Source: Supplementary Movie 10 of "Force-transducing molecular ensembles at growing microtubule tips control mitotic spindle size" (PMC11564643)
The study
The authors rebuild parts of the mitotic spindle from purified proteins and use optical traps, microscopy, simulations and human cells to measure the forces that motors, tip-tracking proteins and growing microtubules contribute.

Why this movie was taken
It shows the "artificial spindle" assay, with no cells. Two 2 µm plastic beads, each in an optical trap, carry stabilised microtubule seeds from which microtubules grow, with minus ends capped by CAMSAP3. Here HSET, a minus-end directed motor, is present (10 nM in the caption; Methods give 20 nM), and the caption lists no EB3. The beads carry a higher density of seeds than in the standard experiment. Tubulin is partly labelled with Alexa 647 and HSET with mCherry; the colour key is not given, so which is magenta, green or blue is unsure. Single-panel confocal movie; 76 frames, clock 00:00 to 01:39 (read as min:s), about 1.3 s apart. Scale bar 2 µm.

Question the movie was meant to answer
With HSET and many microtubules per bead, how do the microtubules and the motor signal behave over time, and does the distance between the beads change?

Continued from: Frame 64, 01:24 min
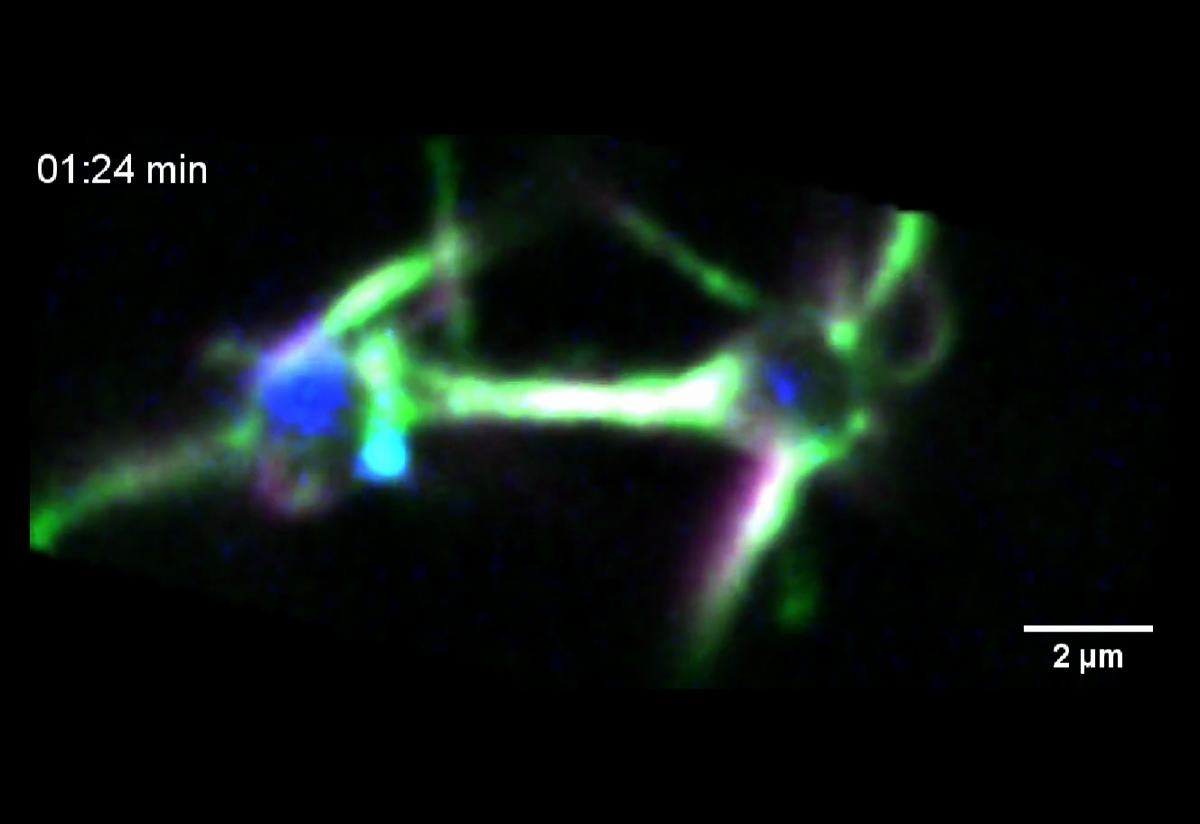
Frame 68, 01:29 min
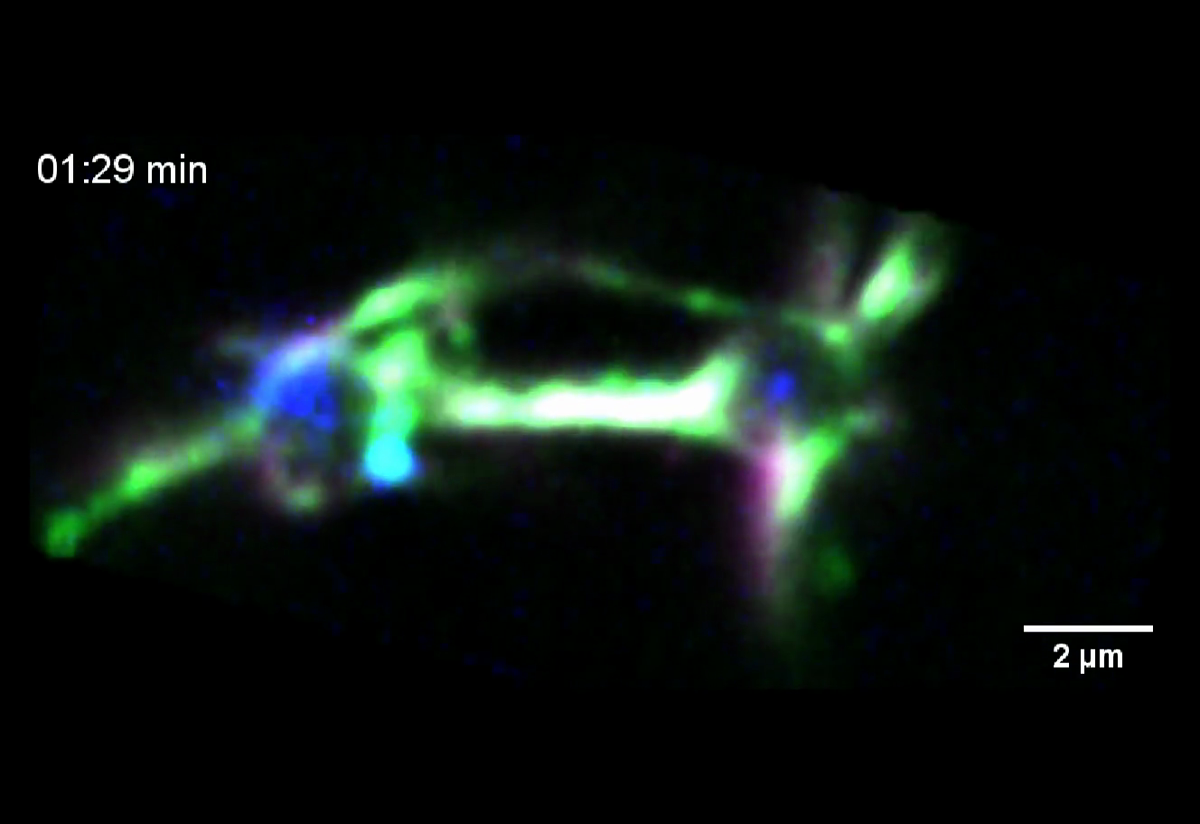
The poles appear to regain a second connection above the main bridge. The left bead's upper arm and the right bead's arm above the gap both swing toward the bridge, forming a nearly continuous shallow arch by 01:29. A faint connection already lay higher at 01:24, so this may be an existing out-of-focus link flattening rather than new contact. HSET zippering antiparallel arms could do this, but the dim apex leaves overlap unproven.

The right bead's lower bundle turns in the same sense as its arm above the gap, both by roughly 10°, while the left bead turns by a similar angle the other way, so bead rotation contributes. The lower bundle blurs and foreshortens, indicating tilt more than catastrophe. Between 01:26 and 01:28, the right bead's outer hook collapses beside its upper arm as the filament crossing the left arm's tip disappears; both are too abrupt for ordinary growth or walking, so release, zippering or loss of focus is likelier.

The main bridge stays stout and attached. Spacing falls slightly, from about 7.5 to 7.3–7.4 µm as the second link flattens, but a change this small during tilting does not establish contraction.

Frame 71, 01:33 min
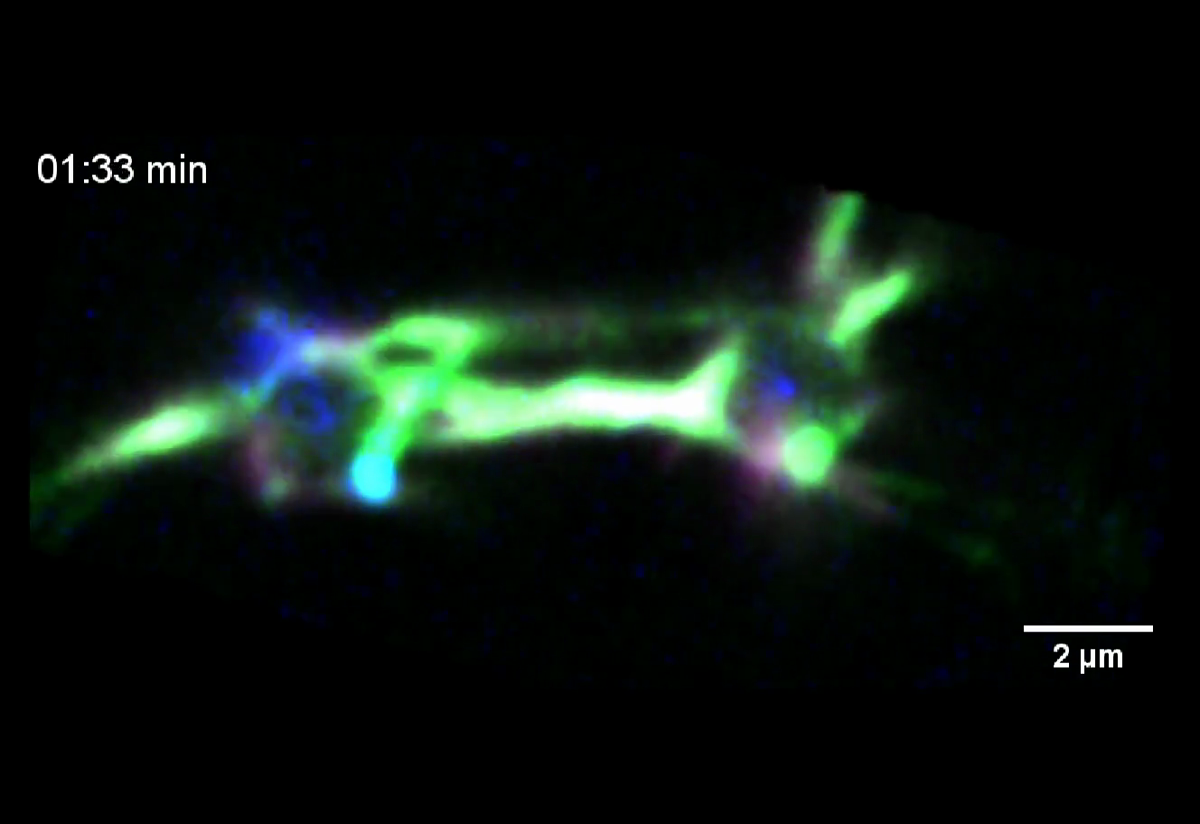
The upper link flattens as both poles turn beneath it, while the main bridge stays attached. Its arch drops by nearly 1 µm between 01:30 and 01:33 until it runs faintly alongside the bridge. HSET tension could straighten such a link, but the left bead's upper arm, outer bundle and the spot near the bridge's root all swing by about 15° in one sense, which would also lower it. The dim middle still leaves an antiparallel overlap unproven.

The third signal's patch opens into a ring with a separate outer part as the bead turns, consistent with material fixed to the bead surface tilting through focus rather than motors leaving.

The right bead tilts most in the last step: its lower bundle collapses to a compact bright spot, probably seen nearly end-on, while faint strands appear outward and another upper arm sharpens. Growth or catastrophe would hardly do this so quickly.

The bridge arches slightly and broadens toward the left bead, so it may be bent by the turning roots. Spacing stays about 7.2–7.4 µm, with no clear further fall.

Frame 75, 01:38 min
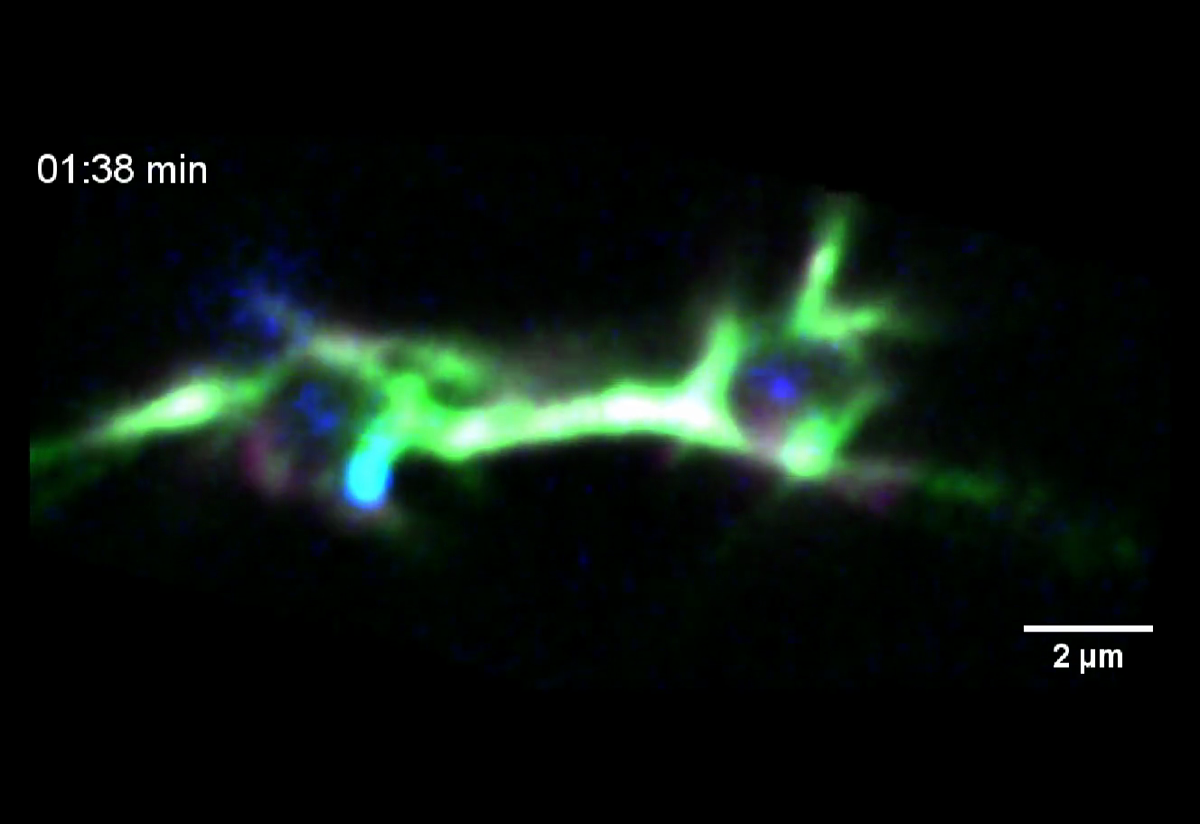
The main bridge tightens into a narrower bundle as its left root bends. By 01:35 its broad left end draws into one bundle, and the bridge, already slightly arched, stands about 0.3 µm out of line by 01:38. HSET zippering loose microtubules together would do this, though tilt could contribute. The root's sharp dip suggests bending by the turning left bead: its upper arm, outer bundle and the spot near the bridge's root all continue by about 10° in the same sense, without release.

The upper link's middle fades mostly by 01:34, leaving haze near the bridge. It may have zippered in, let go or defocused, so it probably carried little load. The right bead tilts: its compact spot opens into a short bundle while its outward strands sharpen.

The bead outlines put the centres about 7.2–7.4 µm apart, roughly 0.3 µm closer than at the start. The bridge thus keeps the poles connected and perhaps slightly drawn in, but it is not shortening the spacing now.

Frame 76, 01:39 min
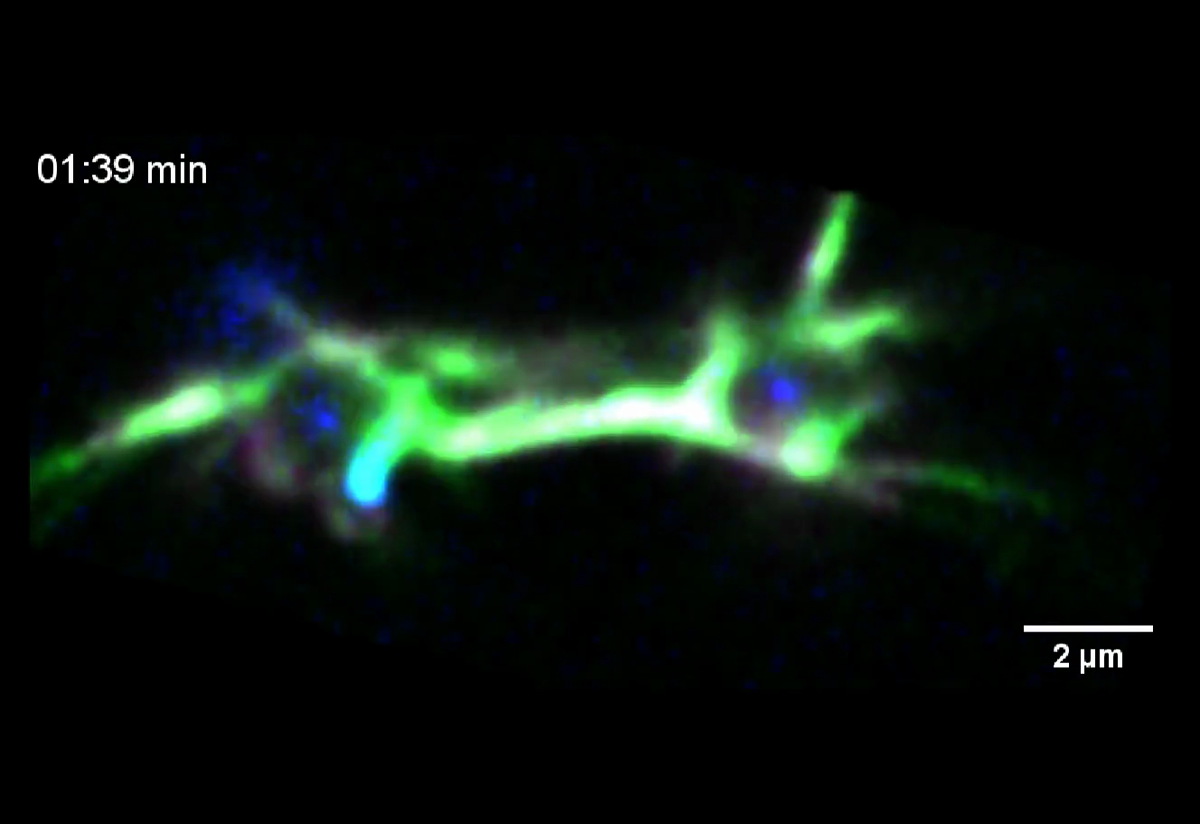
The artificial spindle ends connected and at most slightly shortened. In this last step the bridge keeps its bright core, shallow arch and bent left root, and the bead centres stay about 7.1–7.3 µm apart.

Away from the bridge, the right bead's upper arm dims at its root as its distal part sharpens, and its lower outward haze resolves into thin, curved filaments. The left outer bundle's far end also separates into strands. Such simultaneous sharpening at both poles within about 1.3 s suits tilt, filament fluctuation or a small shared focus change better than growth, and the dim root need not mean detachment.

Across the movie, HSET probably holds dense, many-microtubule links together while the beads turn and tilt around them. The spacing fell by roughly half a micrometre by about 00:50, held until 01:13, widened again when the bridge appeared to lose a strand at 01:15, and then settled about 0.3–0.5 µm below its start. HSET pulling would give the fall and the recoil, but tilt limits confidence. Why the pull never grew is unresolved: trap stiffness, opposing growth forces, or mostly parallel bundles could each explain it, and without a channel key the motor's redistribution remains uncertain.

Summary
Stabilised seeds on two trapped beads make aster-like poles, and microtubules reaching between them form a minimal spindle. HSET can crosslink these microtubules and, where they overlap antiparallel, should pull the poles together. At 00:00 the left pole carries a broad fan and only a thin filament crosses the gap. A second link appears at 00:20–00:27 and by 00:32 has thickened into a stout main bridge, faster than growth allows, so existing microtubules probably zippered together. The original, thinner link arched by 00:36 and was gone by 00:37, apparently released at the left bead. The main bridge then persisted while both beads turned and tilted, and the poles crept closer. At 01:15 one of its root strands on the left bead appeared to let go. In that step the bridge straightened, both beads turned and the poles moved apart. The bridge filled in again at 01:23 and arched by 01:38. Another upper link may have formed around 01:29, then faded. Many arms vanished or appeared too quickly for growth or catastrophe, so tilt explains much of the apparent turnover.

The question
Microtubules go from loose fans and a thin link to a dense, lasting bridge in which both filament signals concentrate. Spacing does change, modestly: about 7.6–7.7 µm at first, 6.9–7.2 µm from about 00:49 to 01:13, 7.3–7.4 µm at 01:15, about 7.6 µm by 01:20, and 7.1–7.3 µm at the end. The fall and recoil fit a bridge that pulled both beads inward and then lost part of its hold. Confidence is moderate, because bead tilt limits each value to about 0.2 µm. There is no progressive contraction. Other work gives a possible reason: the related motor Ncd slips on its diffusing tail and exerts only sub-piconewton forces between antiparallel microtubules (PMC5992172). The movie has no force trace or HSET-free control.

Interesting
1. One filament signal roughly doubles on microtubules across the whole movie while the other falls by about a third in mean brightness. Bleaching could explain the fall but not the rise. The rising signal extends up to about 1 µm beyond the other at some arm tips, and the falling one is relatively richer near the beads from about 00:07. That would suit tubulin and a minus-end-directed motor respectively, so the rise may be polymer gathering into bundles. However, the rising signal also coats the beads in the lower-density Supplementary Movie 1, so the assignment is a guess. Test: identify the channels and correct for bleaching.

2. The right bead turns by about 55° in one direction between 00:19 and 00:48, and the left bead by about 75° between 01:09 and 01:39, with the bridge attached. Kinesin-14 produces torque between antiparallel microtubules (PMC7244531), mainly about their long axis. By my estimate, though, a bare 2 µm bead would turn tens of degrees per frame by thermal motion, so motor torque is not needed. Test: track marked beads in three dimensions with ATP, with a non-hydrolysable analogue, and without HSET.

3. The recoil at 01:15 coincides with loss of a strand and of the bridge's bow. If the strand carried load, trap force should drop in that step; if a disturbance moved both beads, force should spike first. Test: record trap force while imaging, and repeat with lower seed density.

